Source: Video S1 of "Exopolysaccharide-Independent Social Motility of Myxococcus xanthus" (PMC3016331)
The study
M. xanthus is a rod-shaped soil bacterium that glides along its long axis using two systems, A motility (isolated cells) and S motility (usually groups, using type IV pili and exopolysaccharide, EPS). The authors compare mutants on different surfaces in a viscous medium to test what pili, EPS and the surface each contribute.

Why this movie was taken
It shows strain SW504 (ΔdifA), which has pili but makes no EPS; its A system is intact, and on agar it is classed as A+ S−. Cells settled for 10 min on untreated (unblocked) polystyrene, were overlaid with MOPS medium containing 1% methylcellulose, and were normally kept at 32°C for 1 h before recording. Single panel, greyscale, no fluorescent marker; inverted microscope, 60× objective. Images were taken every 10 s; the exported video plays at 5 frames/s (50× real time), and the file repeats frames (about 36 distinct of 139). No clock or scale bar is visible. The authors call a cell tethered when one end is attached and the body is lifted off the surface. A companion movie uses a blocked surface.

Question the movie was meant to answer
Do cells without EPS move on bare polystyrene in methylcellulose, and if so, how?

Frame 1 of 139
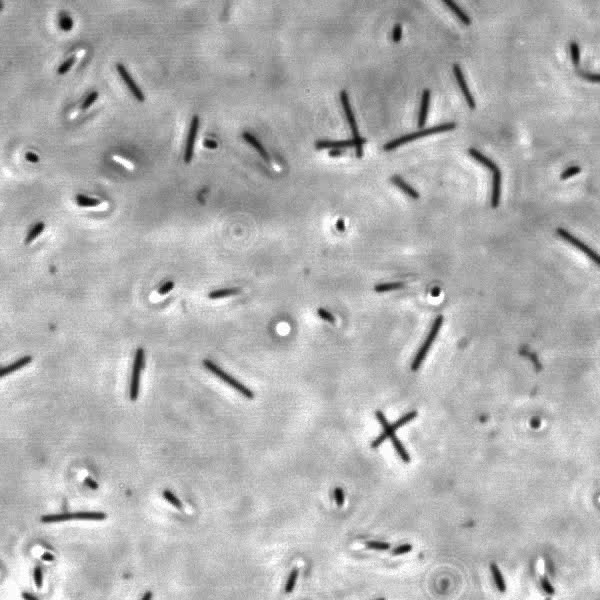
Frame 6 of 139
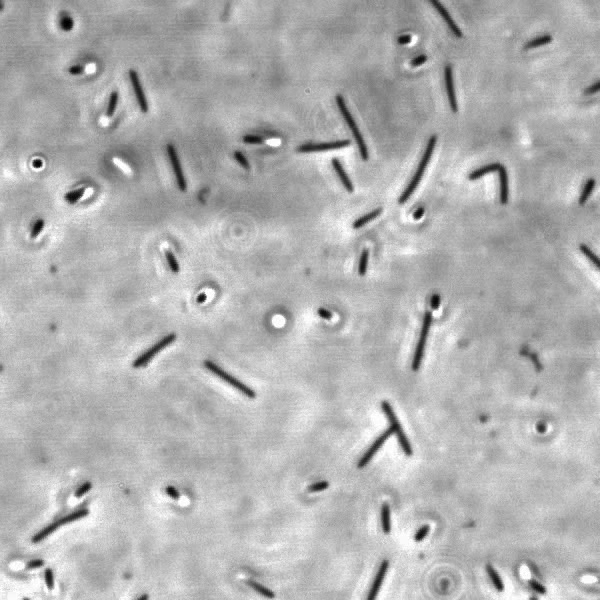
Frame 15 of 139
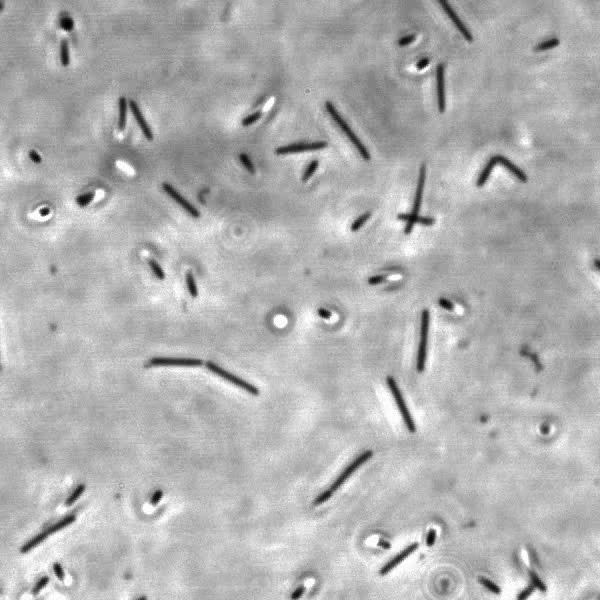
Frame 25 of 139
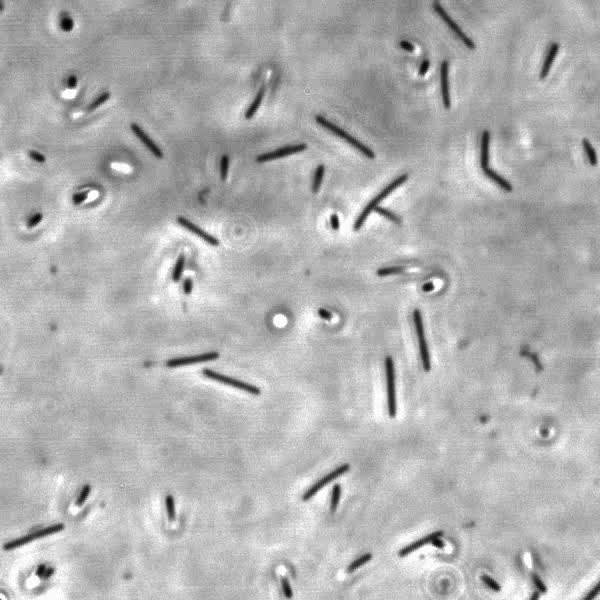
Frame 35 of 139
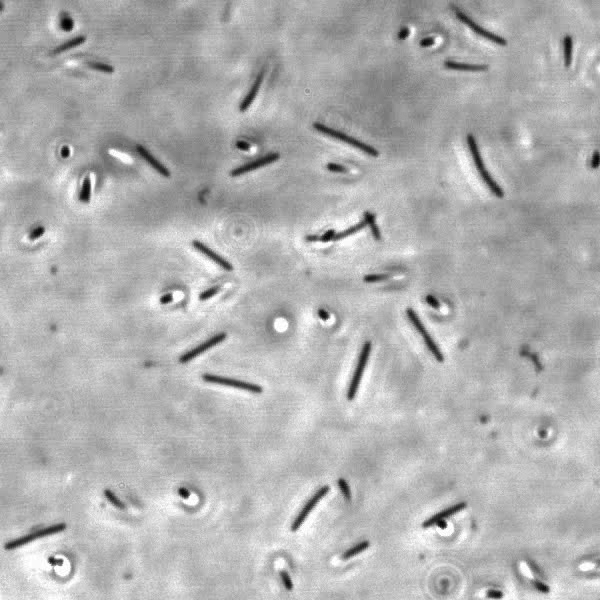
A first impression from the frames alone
A flat cell turns about 100° one way almost in place, then stops. Frames: followed step to step, this rod turns in one sense from descending, through level (about frame 44), to steeply rising by about frame 73. The total is about 100° by eye over about 3 min, while its centre moves less than half a body length. From about frame 83 to the end it barely turns, although it stays flat and neighbours keep moving. The notes describe swings of 10-20 s about one pole. This is minutes-long turning about a point near mid-body, followed by arrest. Established: axial gliding or a pull at one leading pole should displace the centre. Inference: the two poles may be pulled to opposite sides, or one pole may be pulled while mid-body adheres. Thermal motion should reverse often and should not stop. Arrest could mean the pulling pole stopped or a new adhesion formed.

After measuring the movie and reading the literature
A flat cell pivots near one end, pauses
One slime-free Myxococcus cell lying flat on plastic swung about 110 degrees in one direction over three minutes by sweeping one end around a point near its other end, froze for about a minute, then moved again; large active turns are common in the same movie and fit the sideways motion already reported for this mutant.

What could not be tested comes first: no pilus mutant, dead cells or labelled pili are available, so the force behind this turn is inferred.

The turn itself is real. In 30 distinct images about 10 s apart, one flat cell below centre turned 105 degrees in about 170 s, 17 of 17 steps in the same sense, reaching 112 degrees by image 19. It then lay still, its angle constant to 0.09 degrees for 60-70 s. Debris stayed within 0.3 px.

Two parts of the first description fail. The stop was a pause: at frame 121 the lower end moved again, and the cell later bent sharply at its middle. And it did not turn about mid-body. The steadiest point lay 76-81% of the way from the sweeping end. Swinging a rod through 105 degrees about such a point moves its centre by just under half a length, so the small centre shift is geometry.

This weakens the case for opposite pulls at both poles, which if balanced would pivot at the middle. One sideways pull on a uniformly dragged rod pivots about two-thirds along (my derivation); a little extra drag at the far end gives what is seen. A pilus anchored off-axis is the natural candidate. Against a pure version, the cell crept 0.47 of its length towards the held end, and three steps pivoted nearer the middle. That end may also have pulled.

Turning depends on the surface. On blocked polystyrene, which binds little pilin, long rods of the same strain turn sixty-fold less in mean square over 80 s (17 tracks against 12), and 0 of 21 tracks has a one-way run over 40 degrees. Thermal turning is therefore very unlikely, and turns in both senses exclude flow.

The cell is not exceptional. In the same movie 8 of 12 tracks include such a run, each checked by eye, and 3 of 12 do so almost in place; only this one then pauses. EPS-producing cells on a blocked surface show it in 3 of 36 tracks, more weakly, so lack of EPS is not required.

The source paper does not describe turning and measured cells moving along their long axes. A 2016 study of the same strain in the same medium reports frequent sideways motion and poor directional persistence. One-ended pivoting is a plausible single-cell form of that behaviour. What is left as new is a pivot position, a minutes-long one-way run and a pause, from one cell. I judge it a new case of a known kind, of low interest.

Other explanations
1. The held end is the puller, drawing the cell slowly forward while the tail swings (about 17%). For: 27.5 px axial creep towards that end, only 2 of 19 steps backwards. Against: the tail travels twice as far (95 against 48 px), and most creep comes late. A mixture with the best explanation is possible.
2. Poles pulled to opposite sides (reader's first reading), about 7%. A balanced couple predicts a pivot at 0.5 L; 8 of 8 steps in images 8-15 lie at 0.71-0.94 L. Unequal pulls remain possible.
3. One pole pulled while mid-body adheres (reader's second reading), about 7%. A pulled pole is plausible, but mid-body wanders 8.7 px against 3.8 px.
4. Neighbour contact, about 5%. A neighbour touches the sweeping end near frame 15 and may have started the turn; the fastest turning has no contact.
5. Thermal turning, under 2%. On the blocked surface the largest 17-step turn of long rods is 32 degrees (268 overlapping windows), and consecutive steps keep their sign in 26 of 79 pairs, against 78 of 102 in S1. Limit: dead cells were not filmed, and adhesion may differ between surfaces.
6. Flow or drift, under 2%. S1 cells turn both ways (+111 and -207 degrees), mean step 0.72 +/- 0.77 degrees.
7. A motility: not separable in this strain; the paper finds A-minus difA strains equally fast.

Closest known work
PMC4731782 (opened), nearest: same strain SW504 in 1% methylcellulose. EPS-minus cells move at high angles to their long axis more often than wild type, lose under 18% of speed when moving sideways (wild type about 41%), have lower directional persistence and slow and fast populations. Same: sideways motion of this mutant in this assay. Left as new: pivot position, the minutes-long one-way run and the pause, in one cell; the passages read do not report these. It also argues that M. xanthus pili pull mostly parallel to the body, which sits awkwardly with a broadside pull at one end.
PMC3016331 (opened): source paper.
PMC4263163 (opened by keyword, no match): P. aeruginosa slingshotting; lead only.
PMC7519303 (abstract only): M. xanthus uses pili at one pole at a time, against a two-pole couple.

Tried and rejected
First nearest-blob tracker jumped to a neighbour at frame 15; replaced. Rod-fit values at images 28-29 rejected: the fit locked on to the abutting neighbour (seen). Two of three debris windows were crossed by cells and rejected. Identity check: all 8 S1 runs and all 3 S5 runs over 40 degrees were inspected as image strips and each follows one cell. That check corrected my first draft, which took the second in-place turner (x 352, y 127; +69 degrees, net 0.18 L) for the kinked cell of; it is a separate straight rod, pivot about 0.65 L. Blocked-surface tracks are longer (median 36 images against 13), so the zero there is not for want of time. Tracks within one movie share a field and are not independent experiments.

